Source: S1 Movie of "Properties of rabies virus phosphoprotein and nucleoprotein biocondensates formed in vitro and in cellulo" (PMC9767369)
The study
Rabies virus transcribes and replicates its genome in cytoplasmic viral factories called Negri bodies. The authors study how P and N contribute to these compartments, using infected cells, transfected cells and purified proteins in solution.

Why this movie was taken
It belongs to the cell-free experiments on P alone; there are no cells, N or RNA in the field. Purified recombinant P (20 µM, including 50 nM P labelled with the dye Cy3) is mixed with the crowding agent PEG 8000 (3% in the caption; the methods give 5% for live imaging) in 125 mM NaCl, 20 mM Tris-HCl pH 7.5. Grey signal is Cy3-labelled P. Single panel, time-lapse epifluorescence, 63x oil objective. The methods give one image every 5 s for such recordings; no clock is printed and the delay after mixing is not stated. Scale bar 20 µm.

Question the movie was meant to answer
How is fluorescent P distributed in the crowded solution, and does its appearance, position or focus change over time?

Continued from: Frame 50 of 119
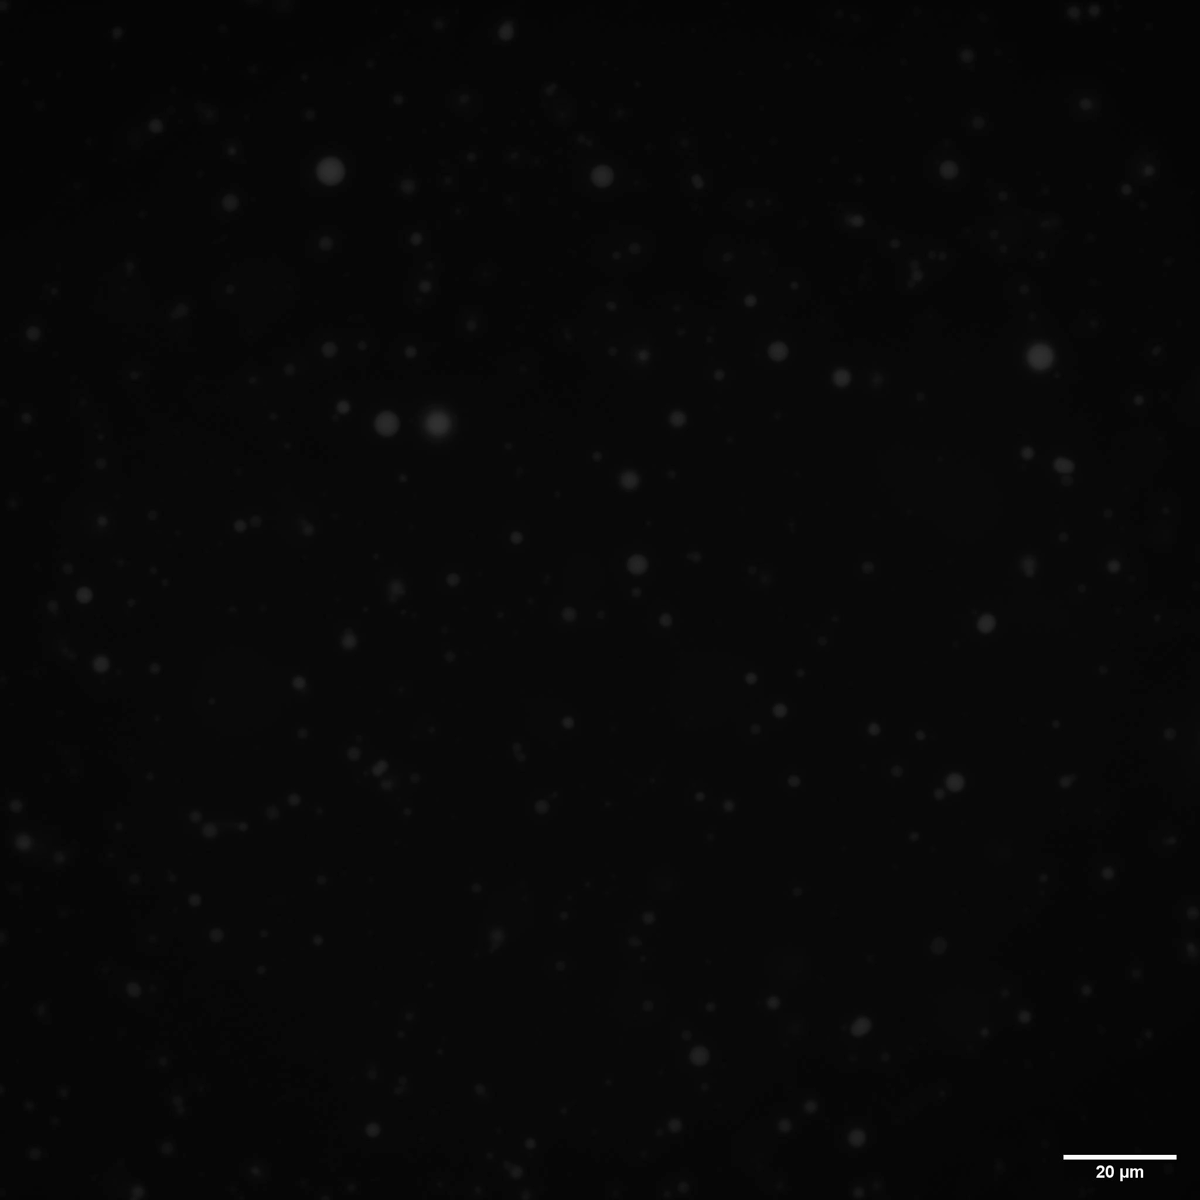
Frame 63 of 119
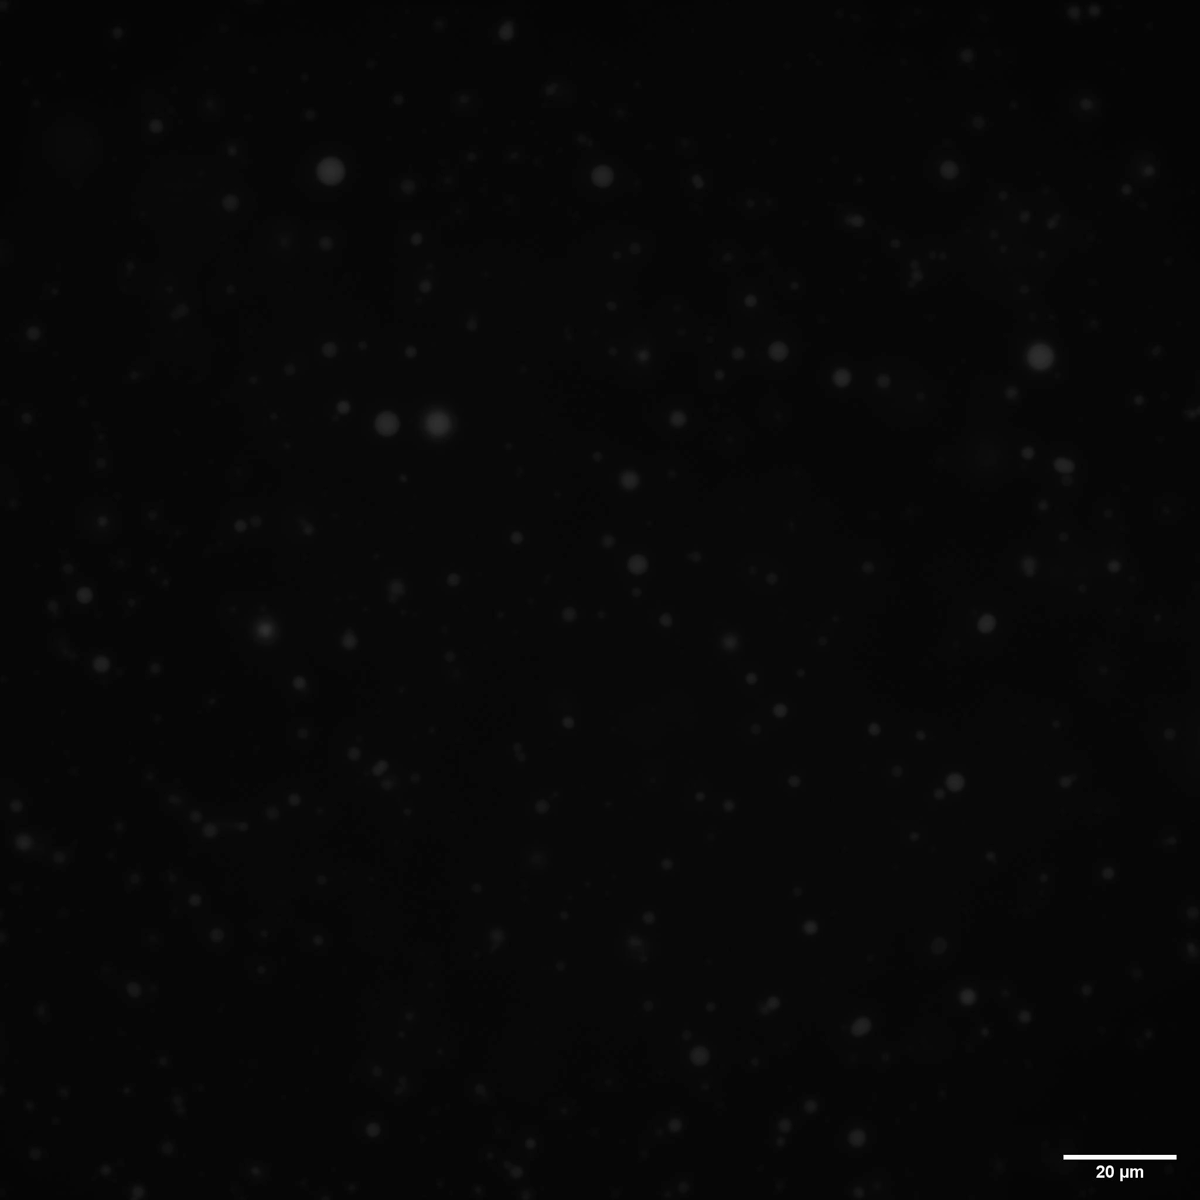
P condensates are still falling out of the bulk after about 5 min, so the suspended supply is not exhausted. The clearest arrival lies below and left of the large pair: it first shows clearly as a broad, dim glow roughly halfway through these 65 s, then contracts over about 30 s into a bright core with a halo. It drifts about 5 µm sideways as it descends, and is probably not yet anchored. Smaller P bodies have sharpened right of centre and in the lower right, while a very wide, faint disc near the upper left suggests another still high overhead.

The settled layer gains bodies without visibly remodelling. The large pair keeps its gap, and the right-hand doublets remain two-lobed. A small body now sits against one in the lower right without clearly merging. The settled spheres have no measurable growth, so coarsening is slow or absent on this timescale; contacts are sparse and those seen keep their lobes, which leaves P's liquidity unresolved.

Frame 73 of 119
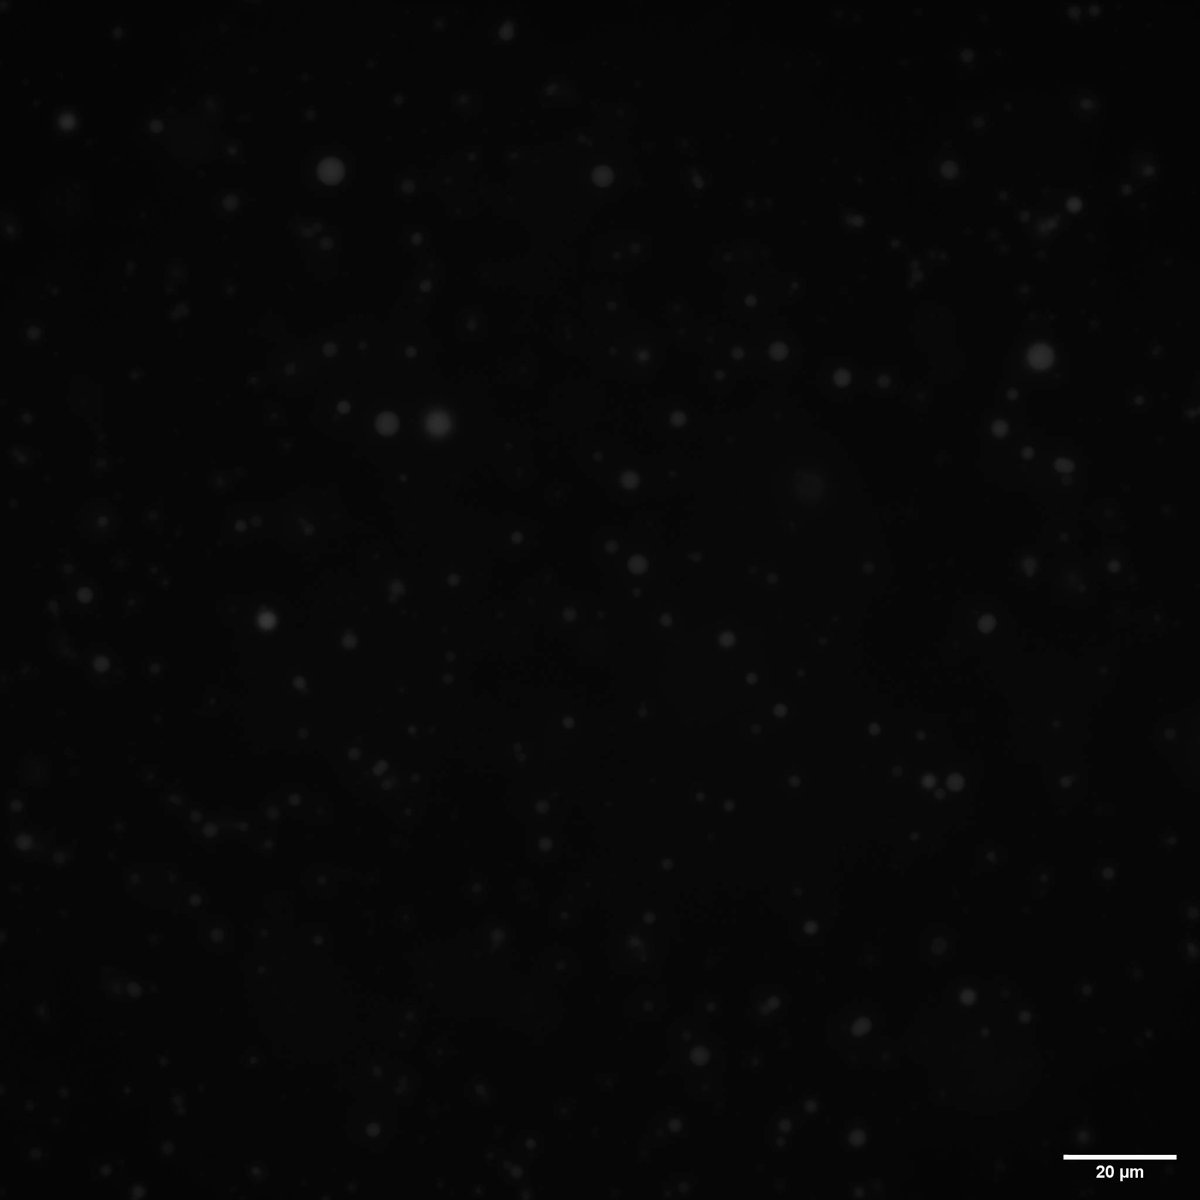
P condensates are still sedimenting at about 6 min, and the very wide, faint disc flagged last time near the upper left has now contracted into a compact, bright body about 4 µm away. That confirms it as a high, suspended condensate rather than background haze. The body below and left of the large pair was indeed not anchored: it wandered nearly 2 µm sideways and back while sharpening, then held still for about the last 15-20 s, as expected if it first jostled near the glass and then adhered. Several arrivals shift the same general way as they sharpen, again favouring slow flow over purely random motion.

On the right, a newly settled P body stops about 2 µm from a larger sphere, with a small one close to both; none has merged. Another broad, dim disc right of centre shows that suspended P remains. The large pair keeps its gap, settled spheres do not measurably grow, and the right-hand doublets stay two-lobed, so liquidity is still unresolved.

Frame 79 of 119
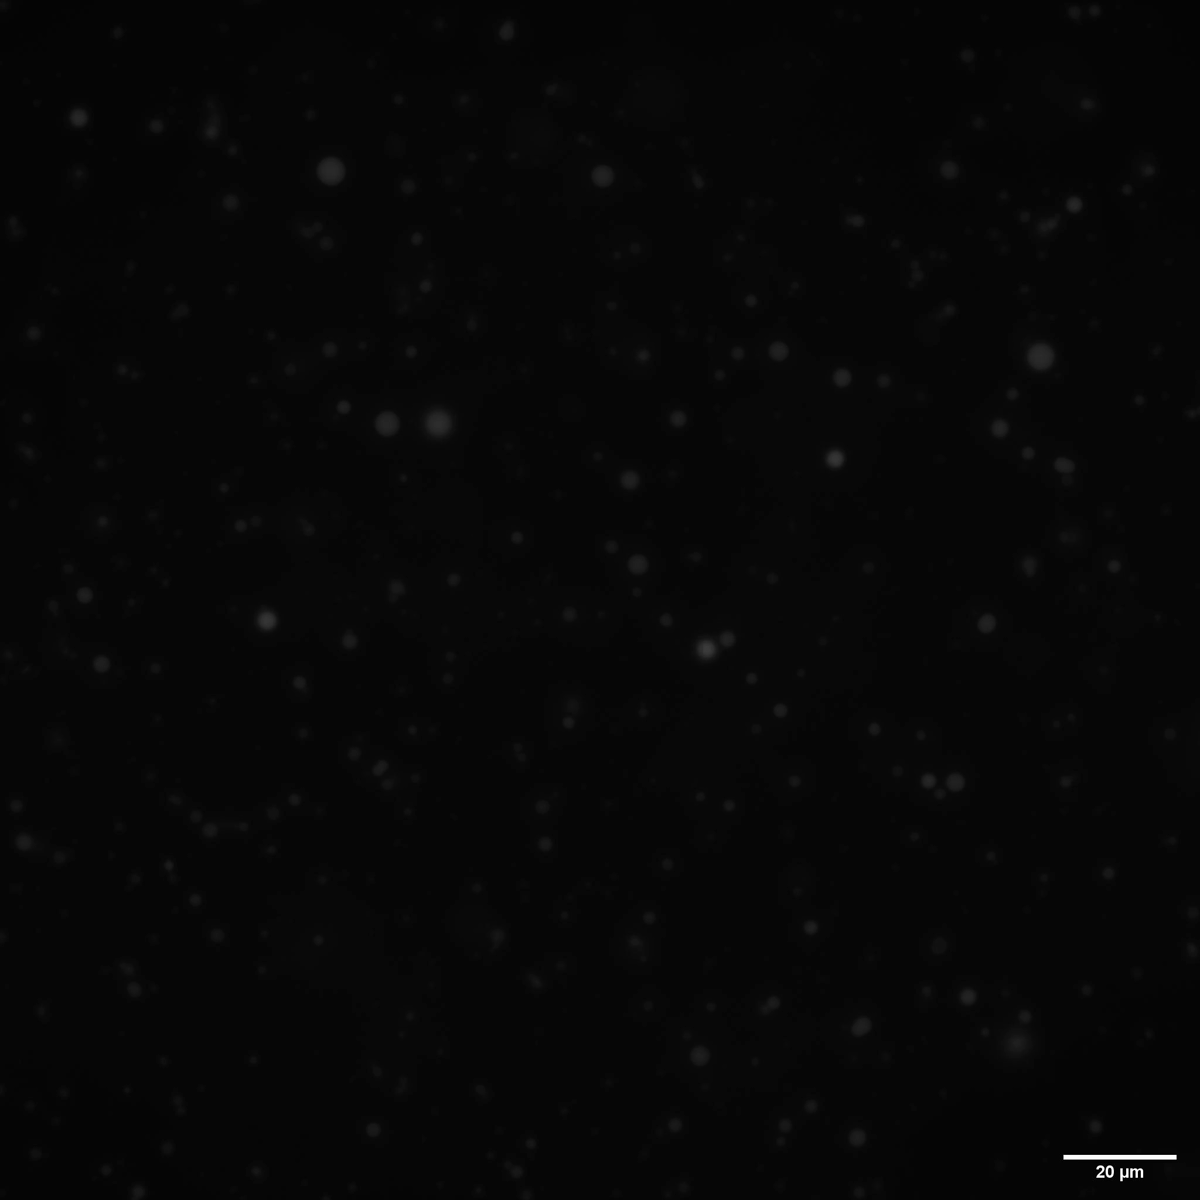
P condensates are still being delivered to the settled layer after about 6.5 min, and over these 30 s several arrive together. The broad, dim body right of centre drifts about 6 µm, then changes from diffuse to compact within a single 5 s step. The settled spheres keep their focus, so this is movement of that body, not refocusing. Its glow was already contracting before this interval, so the whole approach resembles the roughly 30-40 s arrivals seen earlier; the abrupt ending is probably a body dropping the last few micrometres into the focal plane.

A more useful arrival is a P body near the centre: barely detectable at first, it becomes a bright, compact spot over about 15 s, landing almost against a smaller settled sphere. Both outlines remain separate so far, making this a new fusion test if they truly share a plane. The upper-left arrival has shifted about 2 µm, so it was not yet anchored.

In the lower right, another large glow shows that the suspended supply persists. The settled spheres show no measurable growth, and the large pair keeps its gap.

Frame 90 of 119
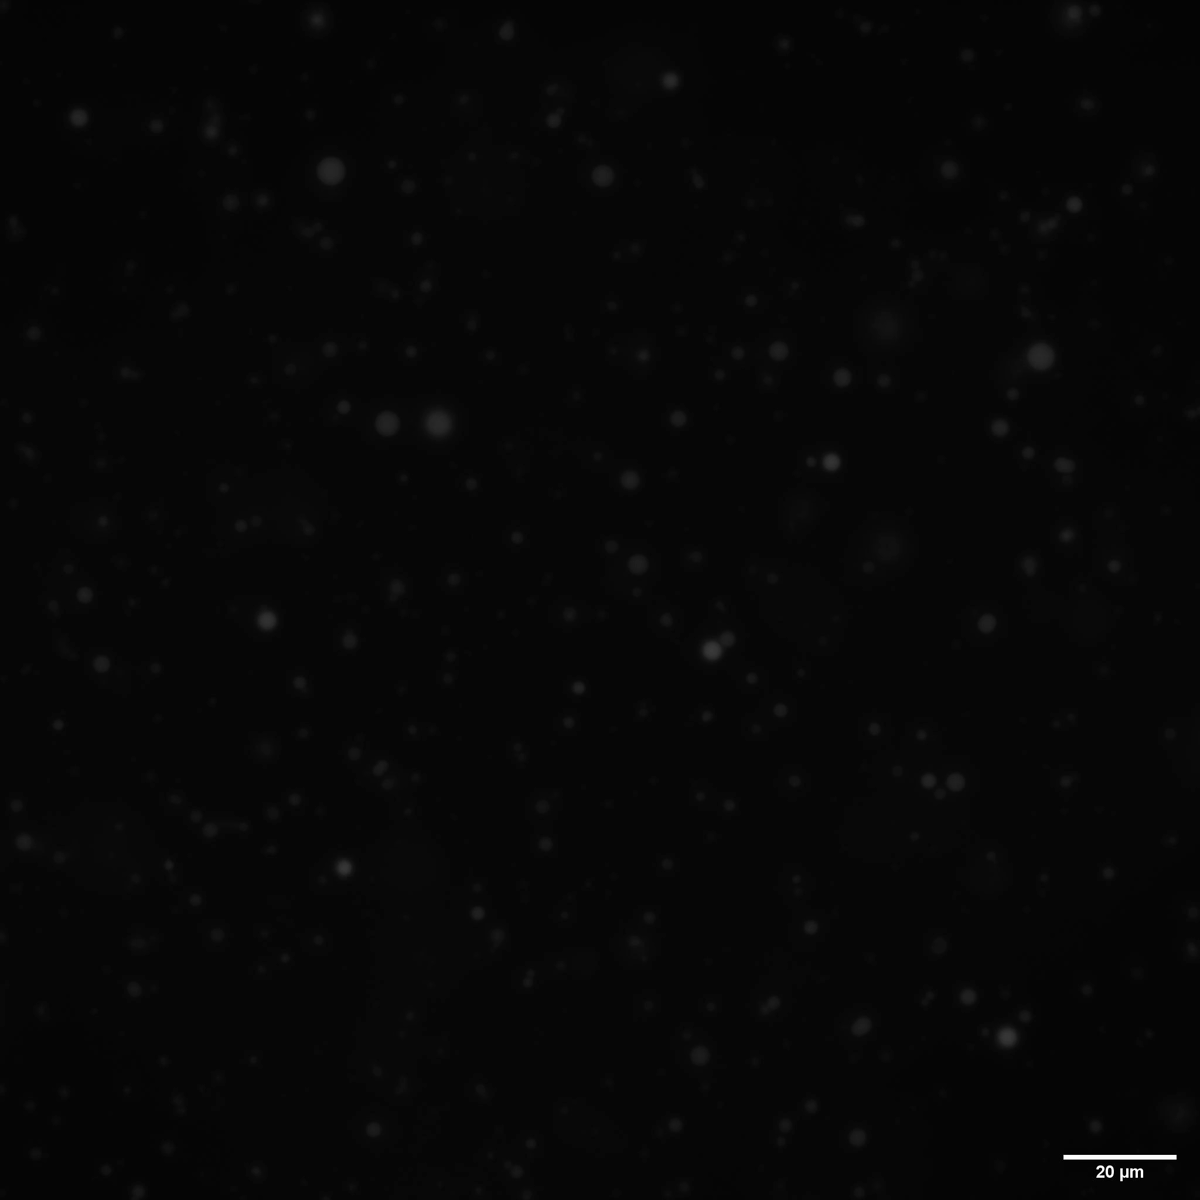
The central pair of P condensates now gives the best side-by-side contact test so far. The larger arrival shifts about 1 µm toward its smaller neighbour within the first 10 s and then holds, so their outlines touch in projection. They stay two-lobed for the remaining 45 s or so. Low-viscosity droplets of this size in true contact would normally round up much faster, so P is probably viscous or gel-like, pinned by the glass, or the two still lie at different heights.

Sedimentation continues at about 7.5 min. The large lower-right glow sharpens within about 20 s, about 2 µm from where it was first noted, but is not captured: it shifts about 2 µm more, blurs, and refocuses within about 10 s. Other bright bodies come down near the top and lower left, the latter going from barely visible to compact in about 10 s. New broad discs right of centre show P bodies still overhead.

The large pair keeps its gap, and settled spheres keep their size. The early ones now give little more than half their initial Cy3 signal, whereas fresh arrivals are bright, as expected if bleaching builds up with time in view.

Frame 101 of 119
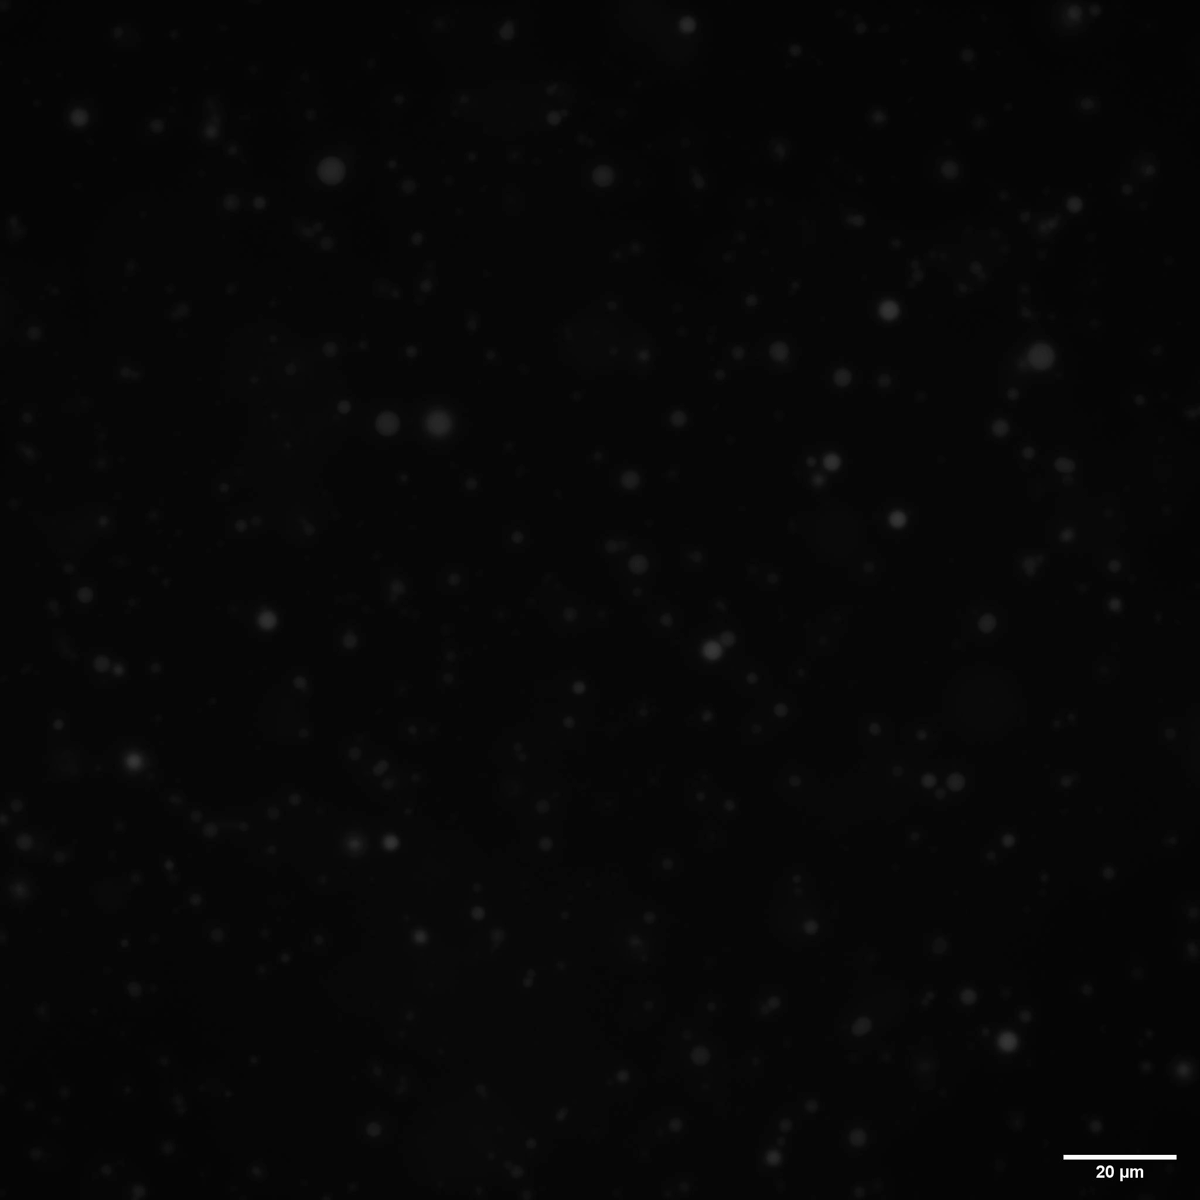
P condensates can reach the focal plane without sticking at once. The bright body that came down near the top stays compact while gliding about 10 µm over 45 s, past settled spheres that do not move, and then stops. Slow flow probably carries it, since several sinking bodies shift the same way. The lower-left arrival was not captured: it wanders about 4-5 µm, then blurs and dims in the last frames while its new neighbour about 6 µm away stays sharp, so it probably lifted off rather than dissolved.

Sedimentation continues at about 8.3 min. The two broad discs right of centre sharpen within about 10 s. One then shifts only about 1 µm; the other blurs again for a few seconds and moves about 4-5 µm before it holds still. Another near the left edge goes from faint glow to bright core in about 30 s, mostly in the last 10 s. Wide, faint discs show that supply remains.

The central pair is still two-lobed after another 55 s, and a small P body newly beside the right-hand sphere and its speck has not merged. Settled spheres still show no measurable growth, and I see no clear fusion.

